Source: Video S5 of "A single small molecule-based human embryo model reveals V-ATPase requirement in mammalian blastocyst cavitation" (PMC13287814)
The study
The authors culture human naive pluripotent stem cells in a flat (2D) trophectoderm differentiation assay and in 3D embryo models. They use these, with mouse and human embryos, to study how the early embryo's outer layer and its cavity form.

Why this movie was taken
It follows living cells in 2D culture in N2B27 medium with 2% DMSO and a ROCK inhibitor; a companion movie (Video S4) shows N2B27 without the DMSO treatment. Grey is label-free holotomography, in which contrast comes from refractive index. Red is LysoTracker Red, a dye for acidic compartments, used to track lysosomes; it is a single wide-field image, so it carries little depth information. The methods describe a 60× objective, one image per minute and 96 refractive-index slices, generally shown as maximum projections; whether this movie is a projection or a chosen slice is not stated. Single panel. The clock gives treatment duration, from 49:00:00 to 57:31:00 (read as h:min:s). Scale bar 20 µm. The exact cell line is not stated for this movie.

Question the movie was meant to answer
How do the cells, the borders between them and the LysoTracker signal change, if at all, during this period of DMSO treatment?

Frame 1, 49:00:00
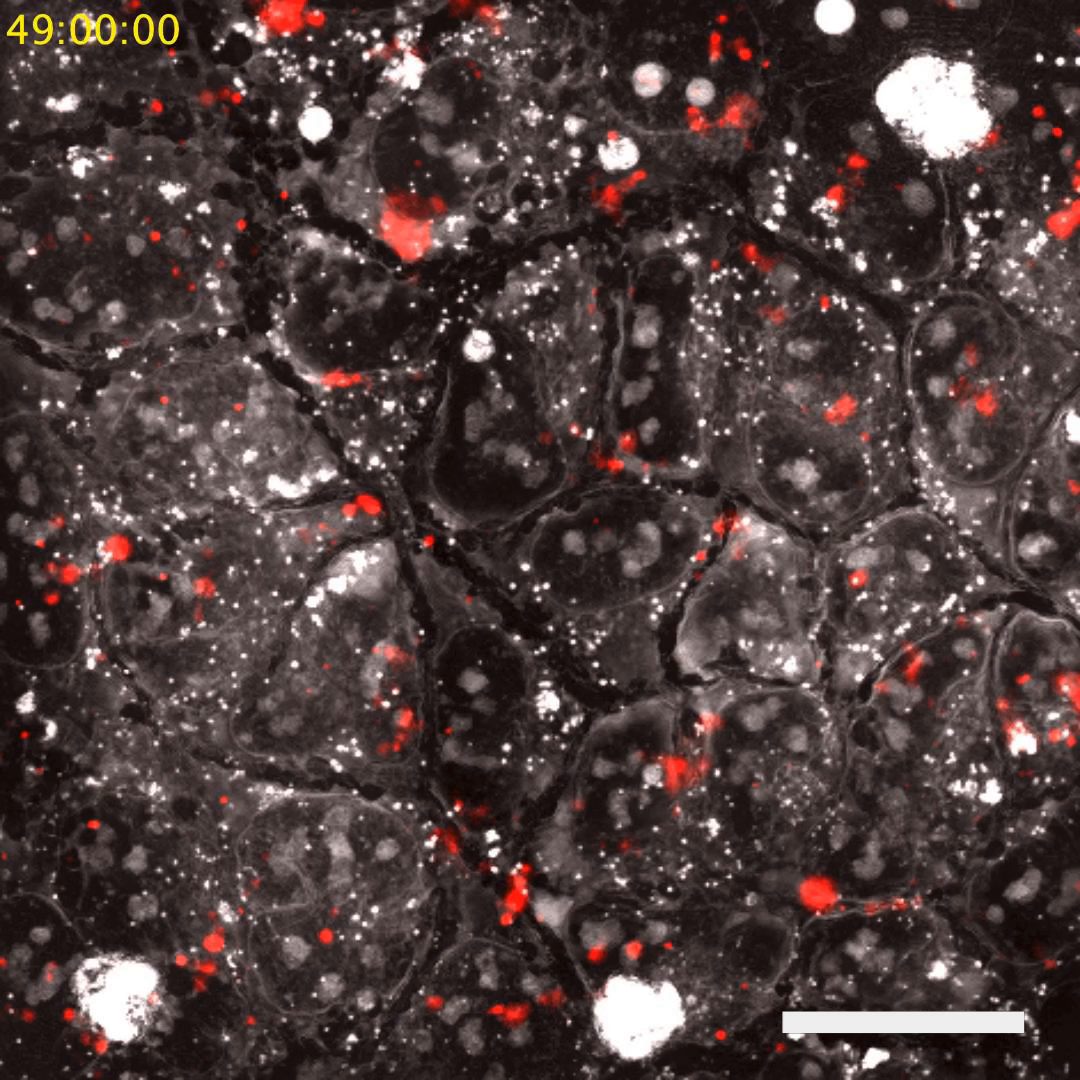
These are human cells, probably derived from naive pluripotent stem cells, growing as a flat, crowded sheet under trophectoderm-type conditions. Trophectoderm is the embryo's outer epithelium. In blastocysts, its cells seal their borders with tight junctions and pump ions so that water follows, inflating the cavity. The ROCK inhibitor should lower actomyosin tension and help cells survive. The experiment asks whether borders and acidic compartments change late in DMSO treatment, and lysosomal traffic toward borders is one thing to watch for. No marker here proves cell identity.

After 49 hours the sheet is nearly confluent. Large oval nuclei, roughly 10–16 µm long, show as smooth, low-index areas holding several dense nucleoli, which fits active ribosome production. The cytoplasm carries many small, very refractile granules, probably lipid droplets. Between many cells run narrow low-index clefts with beaded edges, most likely fluid-filled intercellular space or vacuoles, while other neighbours meet along thin, tight lines. Acidic compartments marked by LysoTracker are uneven: scattered puncta in some cells, larger clusters in others, several beside nuclei or along the clefts. Because the dye image is wide-field, a cluster at a border could lie above or below it. The few large, intensely refractile bodies are probably dead cells or debris.

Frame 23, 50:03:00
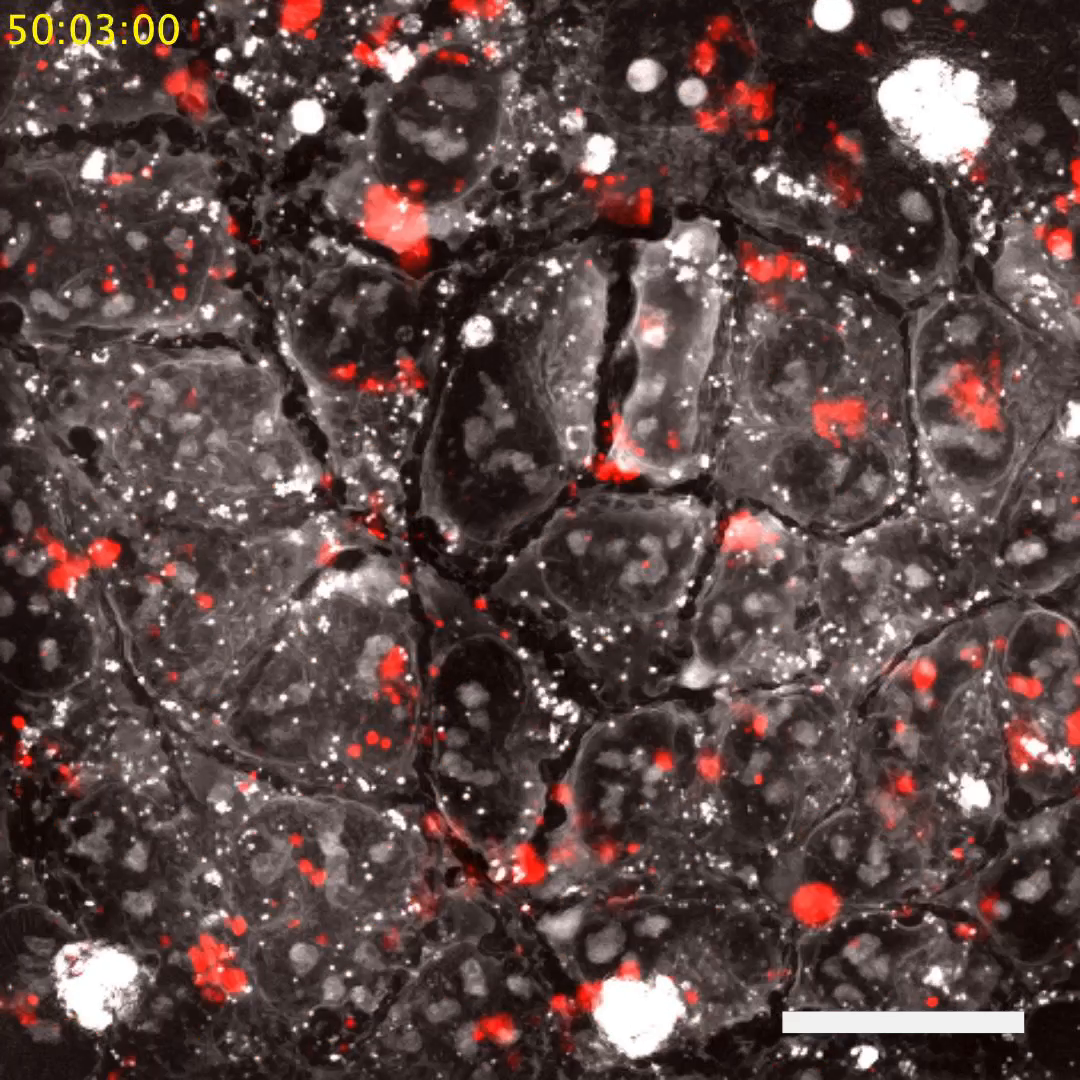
Individual cells appear to be exchanging water with the clefts beside them while the sheet stays in place. The cleft along the narrow, elongated cell near the centre widened by 49:28 and partly narrowed again. By 49:56 a low-index pocket, walled off from the cleft by a thin line, had pushed into that cell's edge and dented its nucleus. By 50:03 cleft and pocket together opened to about 2–3 µm as the cell turned abruptly denser, its refractile signal roughly doubling within 14 minutes. Its nucleus lost its low-index look, though its nucleoli remain visible. The facing edge of its neighbour also brightened. Probably the cell lost water or was squeezed by cleft fluid, concentrating its contents; rounding up or rising in the sheet could look similar.

A second cell, below and to its right, changed more modestly. Dense at 49:00, it lost about a fifth of its signal by 49:35, showing an ordinary nucleus as its cleft thinned, but was as dense again by 49:49. Density like this can therefore come and go and need not mean death.

LysoTracker signal rose within the first 7 minutes, too fast to read confidently as lysosome formation. Clusters mostly reshuffled locally; one stayed at the lower end of the opening cleft, without showing fusion there.

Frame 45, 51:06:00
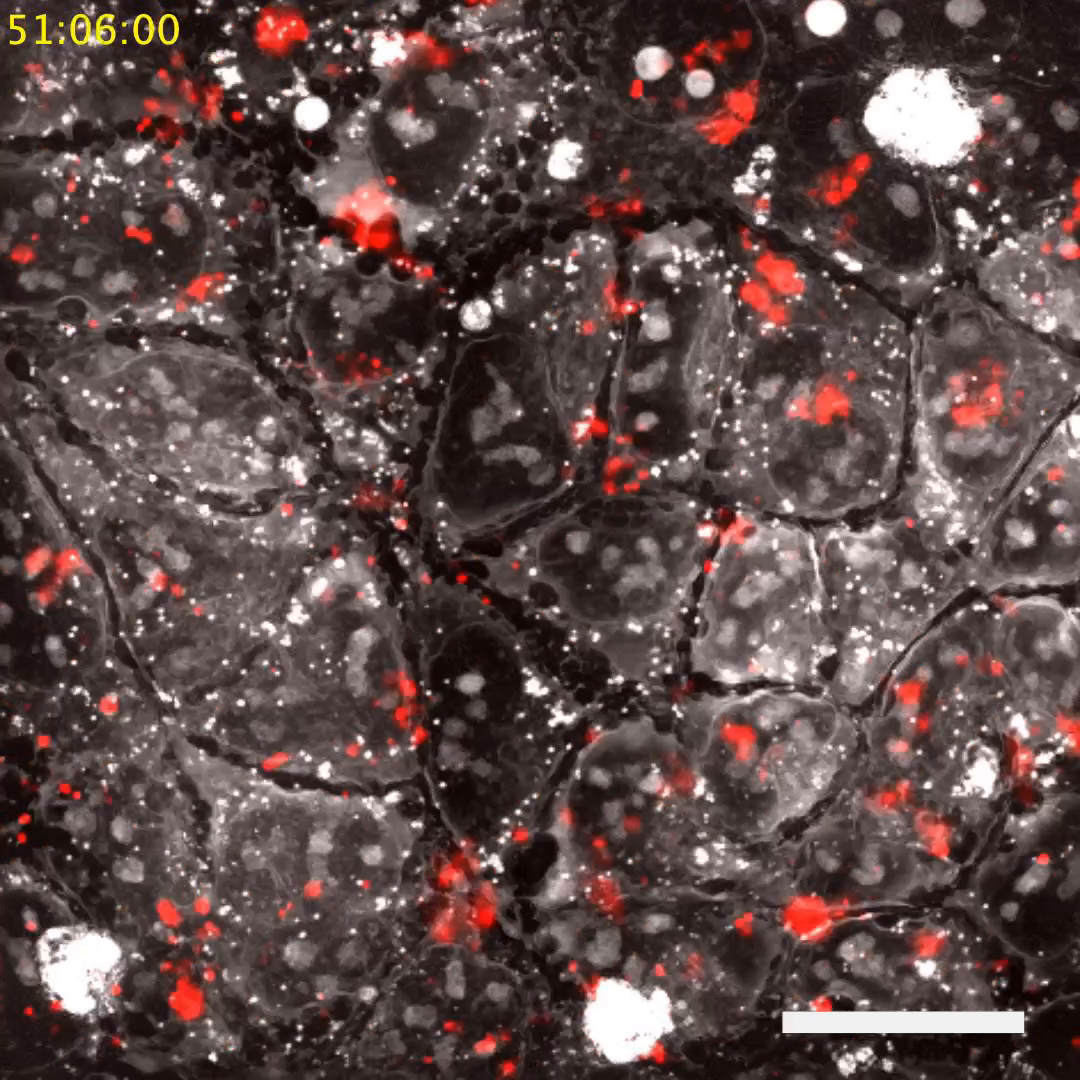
The fluid imbalance at the central cleft reversed, and the narrow cell came close to its starting density, which supports reversible water loss or squeezing over death. It was still dense at 50:10, though its nucleus was clearing. Much of the drop came by 50:17, and by 51:06 the cleft was a thin line. The walled pocket in its edge outlasted the dense phase: it was rounded beside the nucleus at 50:24 and gone by 50:31, having lasted about half an hour. It could be an inward bulge or fold of the cleft, or engulfed fluid. Mouse embryos at lumen onset secrete cytoplasmic vesicles between cells within about a minute [PMC6912163], much faster than this pocket changed. Cleft fluid may have re-entered the cell or drained along neighbouring spaces.

Similar changes then appeared elsewhere. The cell below and to the right, which had cleared only briefly, grew denser still by 51:06, and the cleft below it opened. Its lower neighbour was also denser by 51:06, and a fluid pocket about 4 µm wide opened at the corner near the lower end of the central low-index cell.

LysoTracker clusters shifted along the closing border and remained there, so acidic compartments near a border do not by themselves predict cleft opening.

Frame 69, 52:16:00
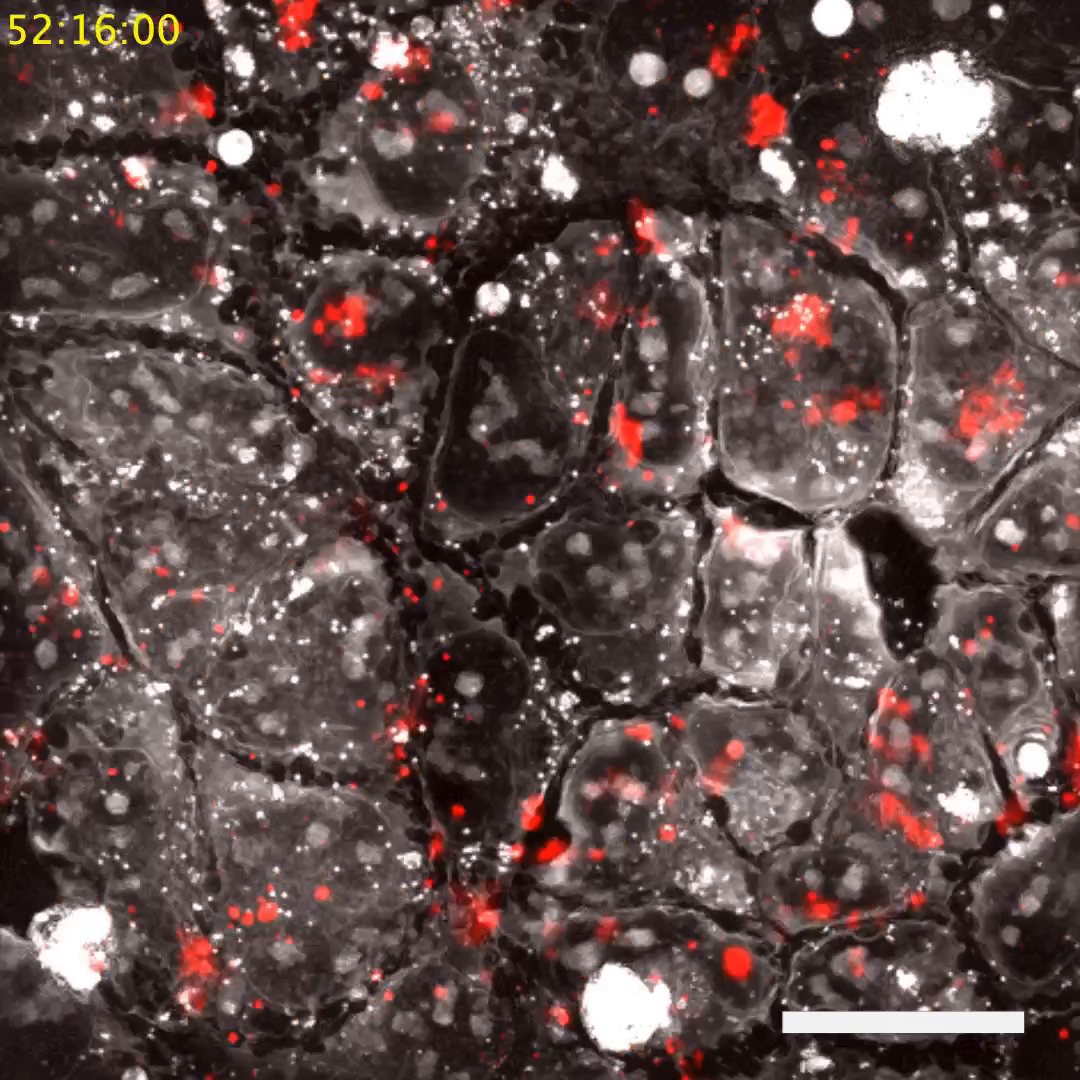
Fluid collected at one junction faster than its neighbours cleared it, producing the largest space so far in the right-hand group. Beside the pair of dense cells right of centre, a small gap appeared at a multicellular corner by 51:27, widened through 51:55 and 52:02, and by 52:16 was a smooth pocket about 5 by 12 µm. The adjacent cell narrowed and became very refractile along the facing edge, consistent with water leaving it or fluid pressing on it. Retraction of that cell could also open the gap, and nothing here shows whether it is sealed. In mouse blastocysts, fluid fractures cell contacts into microlumens that exchange fluid [PMC8445475]; similar hydraulics is possible here.

Other spaces were transient. The corner pocket beside the central low-index cell rounded up to about 5 by 6 µm by 51:20, then had largely collapsed by 51:27 as its dense neighbour bulged back. A cleft near the right-hand cells opened around 51:41–52:02, then narrowed.

Few LysoTracker clusters lined the growing pocket, so lysosomal delivery is not evident there. At 51:27 LysoTracker coverage fell across the field to about a fifth, and was mostly back by 51:41. The unlabelled image also changed more in that step than in an ordinary 7 minutes, so refocusing or an interruption is likelier than a biological loss.

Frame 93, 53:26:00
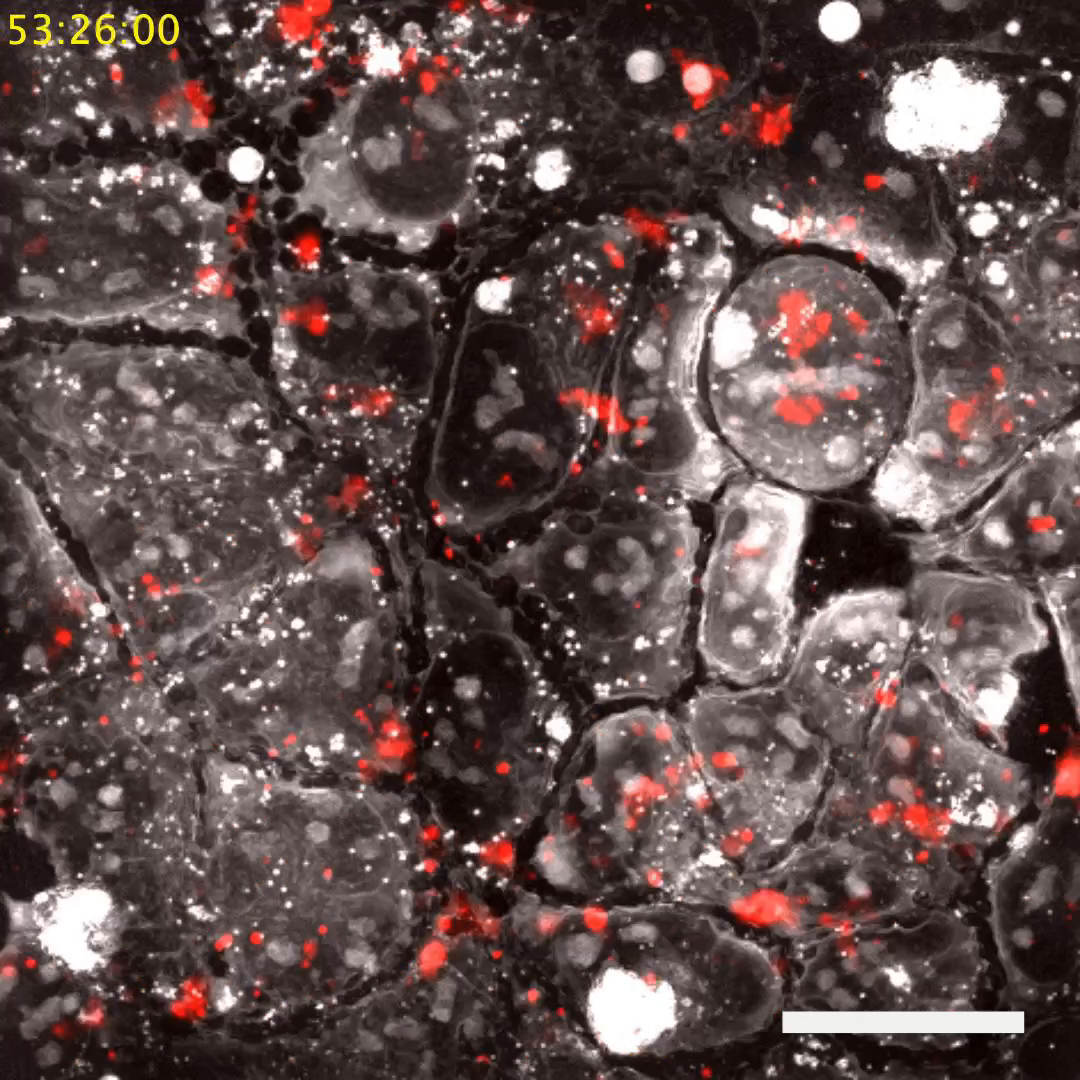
The large cell above the fluid pocket entered mitosis, so division is now one source of shape change in this sheet. By 52:30 its nuclear outline was lost and condensed chromosomes were visible as it began rounding. They gathered into a refractile band between 52:44 and 52:51 that settled across the middle by 53:05: a metaphase plate, still unsplit at 53:26. LysoTracker clusters sit on either side, much as two clusters already lay before the cell rounded, so gathering at spindle poles is not shown. Neighbours are narrowed and dense against it, so rounding evidently proceeds despite the ROCK inhibitor.

Beneath it, fluid appears to shift between spaces. A second pocket opened over the left dense cell by 52:30 while the first shrank sharply by 52:44; the first then re-expanded to about 8–9 µm as the second nearly closed by 53:26. That cell's densest edge moved from top to side, facing whichever space was large, which favours local pressing or water loss. Mitotic rounding may help displace fluid, though a connecting channel is unproven.

LysoTracker puncta lay at the second pocket's site before and during opening, but wide-field imaging cannot show whether lysosomes fused there.

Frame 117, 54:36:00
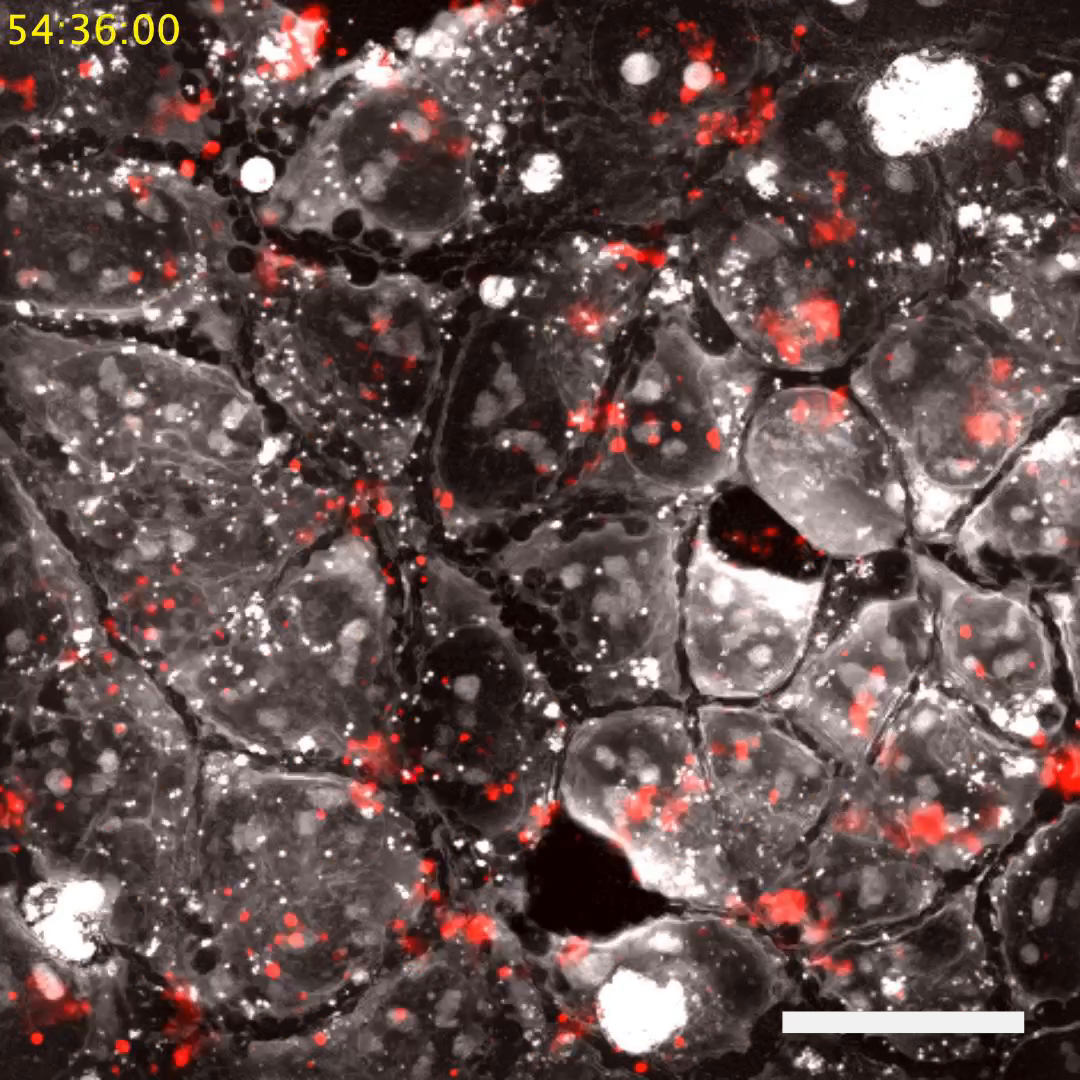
The mitotic cell completed chromosome segregation and split, while fluid kept appearing and disappearing at its neighbours' junctions. Its metaphase plate persisted to 53:40, separated by 53:47, and two rounded daughters with condensed chromosomes were divided by a cleft at 54:01. Cleavage needs actomyosin, so ROCK inhibition has not blocked it. By 54:36 the chromosomes had lost density and the upper daughter was spreading. The dense, narrowed neighbour on the left relaxed as division ended, supporting mechanical squeezing.

Both daughters inherited acidic compartments, which from 54:01 faced the new border; the lower chromosomes moved past their LysoTracker cluster in anaphase.

Below, the second pocket reopened by 54:01, shrank, then enlarged, and the dense cell's densest edge again faced it. LysoTracker puncta overlap this pocket, although their depth is unknown. The corner beside the central low-index cell, which had opened and collapsed around 51:20, reopened as a small gap by 53:33 and grew from 54:01 into the largest pocket yet, about 12 by 10 µm, with only sparse puncta along it. Reuse of the same corner suggests a weak or leaky junction there. Meanwhile the space right of the dense cell closed, and another opened above the upper-left cells by 54:15. Fluid is probably redistributing locally.

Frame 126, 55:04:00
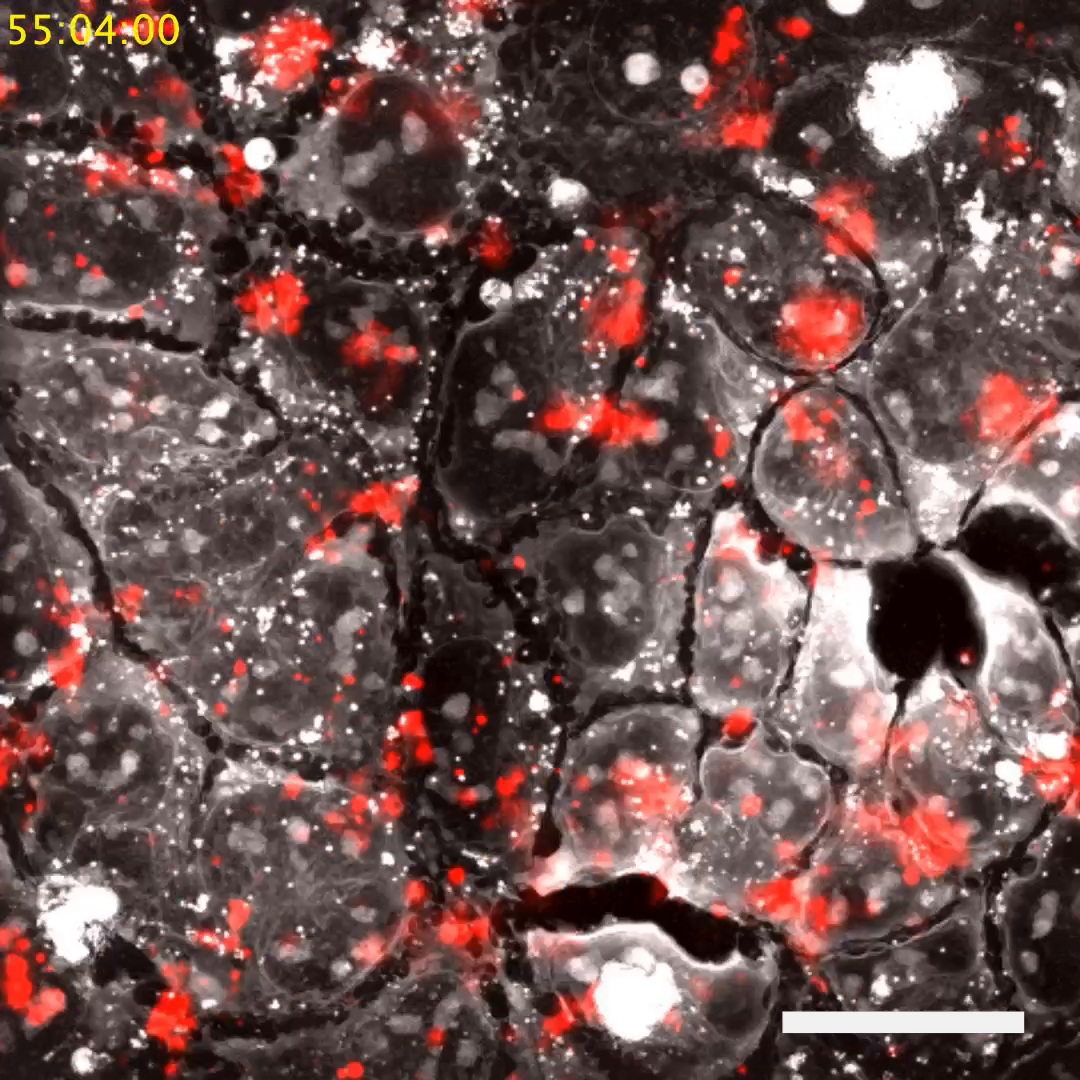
Fluid continued to move between junctions, with one space nearly emptying as others nearby filled. The pocket below the lower daughter cell shrank gradually, then collapsed to a beaded cleft between 54:57 and 55:04. The cell beneath it lost its dense edge, while the next cell to the right became intensely refractile where it faces a new pocket about 9 by 11 µm. A second space opened beside that one. Both began as small gaps by 54:57, so local transfer is plausible, though no channel is visible. The lower-left pocket flattened into a cleft about 20 µm long, and its upper neighbour bulged back.

LysoTracker puncta overlapping the shrinking pocket ended up along its residual border, whereas the new large pocket has few. That gives no support for lysosomal delivery driving opening.

The daughters' condensed look has faded and their intervening cleft has closed to a tight contact, consistent with exit from mitosis. LysoTracker coverage about doubled at 55:04, across the field. In the same step the unlabelled cells changed about as much as they usually do in 40 minutes, so refocusing or an unmarked recording gap may contribute, and these pocket changes may have taken longer than the clock suggests.

